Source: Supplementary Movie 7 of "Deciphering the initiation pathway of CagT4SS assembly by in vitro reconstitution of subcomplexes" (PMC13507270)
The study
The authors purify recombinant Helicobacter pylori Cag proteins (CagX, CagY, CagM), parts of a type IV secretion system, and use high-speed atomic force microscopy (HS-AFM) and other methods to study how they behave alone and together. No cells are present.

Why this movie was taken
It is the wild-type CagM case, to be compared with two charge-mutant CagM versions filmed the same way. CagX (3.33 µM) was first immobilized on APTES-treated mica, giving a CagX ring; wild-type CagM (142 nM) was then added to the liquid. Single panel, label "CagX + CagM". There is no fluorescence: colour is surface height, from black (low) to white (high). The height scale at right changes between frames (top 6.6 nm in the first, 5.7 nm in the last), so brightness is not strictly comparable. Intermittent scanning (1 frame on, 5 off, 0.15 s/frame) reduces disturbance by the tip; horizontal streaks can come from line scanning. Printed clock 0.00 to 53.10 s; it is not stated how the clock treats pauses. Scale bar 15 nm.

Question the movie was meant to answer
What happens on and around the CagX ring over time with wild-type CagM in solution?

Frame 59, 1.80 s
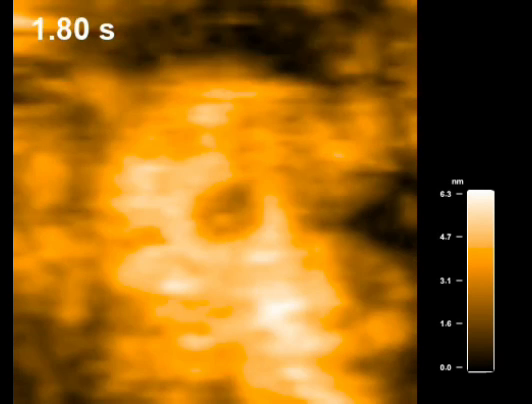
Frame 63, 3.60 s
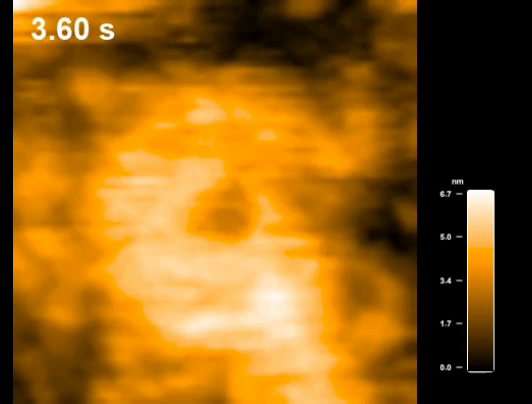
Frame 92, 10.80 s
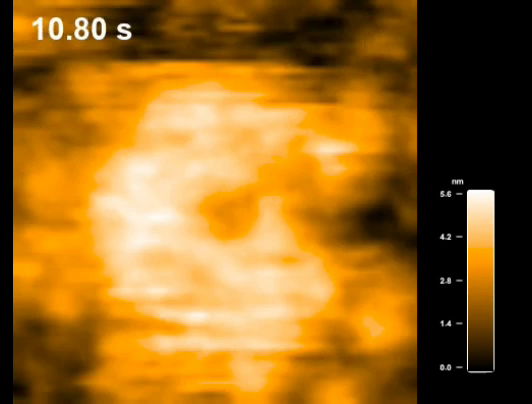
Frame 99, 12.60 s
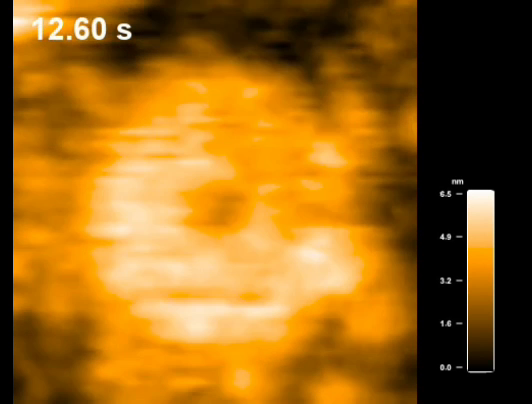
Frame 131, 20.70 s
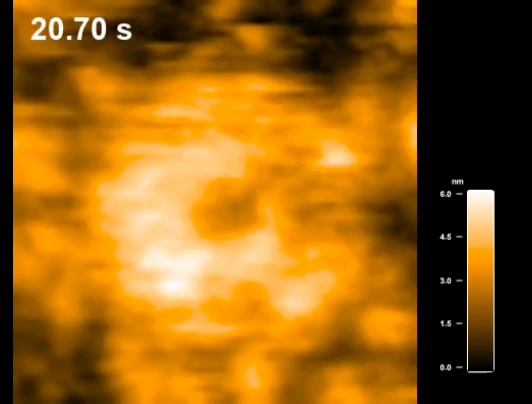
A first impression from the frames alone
Gap in the outer arc fills across its width within one 0.90 s step. The sector stays low from 0.90 to 11.70 s and stands more than 1 nm higher at 12.60 s, while the mica barely changes (seen). With 142 nM CagM and typical protein association rates (established range about 10^5-10^6 per M per s), a single free site would bind a molecule only about once in 7-70 s. Several independent arrivals in one step would therefore be unlikely (inference). Arrival of a pre-formed oligomer, lateral transfer from a pool on the mica, or cooperative closure of the arc's two ends are better candidates. Mobile CagX is also possible.

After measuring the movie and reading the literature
A collar gap fills abruptly, mostly between snapshots
In one recording, a gap in the protein collar around a bacterial secretion-system ring stays low for about 11 seconds, then about two thirds of it fills between two snapshots 0.9 seconds apart; the patch is about as wide as one repeat of the collar.

What is untested comes first. No measurement here identifies the arriving molecule or its size, the CagX-only control lasts only about 7.5 s, and Fig. 3f could not be opened.

A CagX ring on treated mica gathers a collar of CagM. In Movie 7 one sector on the right is missing, and the first reader saw it fill between two scans. The event is real, once, on one ring. The sector reads 2.48 +/- 0.19 nm for thirteen scans, 4.2 nm at 12.60 s, and 4.77 nm on average to 18.0 s. Mica and the far surface do not change. It is the largest step and sustained change of any 30-degree sector, and remains the largest sustained change after tracking the ring. But only 63-74% of the rise falls in the first step; the upper part filled a scan later. The sector partly reopens at 18.9-23.4 s and refills, so this is exchange, not final closure.

How much protein? The patch is 40 degrees wide at half height. One repeat of the authors' seven-fold collar is 51 degrees, so by inference 2-4 CagM chains arrived. CagM averages about 488 kDa in solution, and its dimer is the proposed building block. One dimer or small oligomer could therefore suffice, and the premise that several independent arrivals are needed is not established. Two quick arrivals fit almost as well. A visible donor is disfavoured: nearby losses are 59 nm3 against 485 nm3 gained.

The same detector finds 2 rises in Movie 7, both in this sector, and 4 rises and 4 losses in wild-type Movie 6. Of the 6 rises, 3 are one-step, and the reported event is not one of them. The DEK mutant movie gives 0 rises and 1 loss, though at another concentration and with more noise. The short CagX-only clip gives none.

The paper already describes repeated CagM binding and release, moving open ends and a sector kymograph with cooperativity. Its review file says CagM binds CagX rings one by one to sectors, often as pre-formed rings when CagY is present. What is left is small: the width of a fill, and a gap open for at least 11 s where the paper gives 0.195 s under faster scanning, a value its authors call tip-perturbed. Filling steps from many rings at several concentrations would separate oligomers from quick dimers.

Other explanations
1. Two or more smaller arrivals within 0.9-1.8 s, helped by neighbours (about 35%). For: first step only 63-74%, lower side first; paper's 2.7-fold cooperativity. Against: at least 11 s of flat level before. Not excluded.

2. Lateral transfer from a visible pool, or spreading of the arc's ends (about 12%). For: the lower side filled first; a tall patch at 285-310 deg, 18-22 nm, present from 0.9 s, is gone by about 8-9 s. Against: it left about 4 s earlier; volume lost within 28 nm is 59 nm3 against 485 nm3 gained over the same windows.

3. Mobile CagX or tip-dragged material (about 6%). For: no adequate CagX-only control; the only clip is about 7.5 s. Against: 0 events in that clip and 0 rises in Movie 9.

4. Display scale, drift or line noise (below 2%). Against: flat mica and far band, zero shift, and a mostly raised level for 40 s.

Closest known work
Nearest, opened: PMC13507270 (source). Same: sector binding and release of CagM on CagX rings, open ends, cooperativity, whole pre-formed CagM rings joining CagX-CagY rings. Left as new: only the width and step fraction of individual fills on CagX-only rings, and the seconds-long open gap under intermittent scanning.
PMC9418332 (passages opened): perforin-2 pre-pore rings opening at about 1.8 per s by HS-AFM. Same: ring opening watched live. Differs: breaks between existing subunits, not refilling from solution.
Openings of abstracts only: PMC5684232 (proteasome alpha7 double-ring disassembly), PMC4381977 (suilysin ring assembly, noncooperative), PMC7511236 and PMC11024343 (native Cag core structures), PMC7496922 (tip effects on bound molecules).

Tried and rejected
Scale artefact and drift: rejected. Mid-scan arrival from the horizontal edge: unsupported. Visible donor patch: volume does not balance. My earlier statement that nearly all the rise is in one step: withdrawn, it is 63-74%. First Movie 6 clock estimates counted duplicate frames; corrected to 136 and 182 s. CagX-only control: run on Movie 10, no events, but about 7.5 s is too short to exclude them.

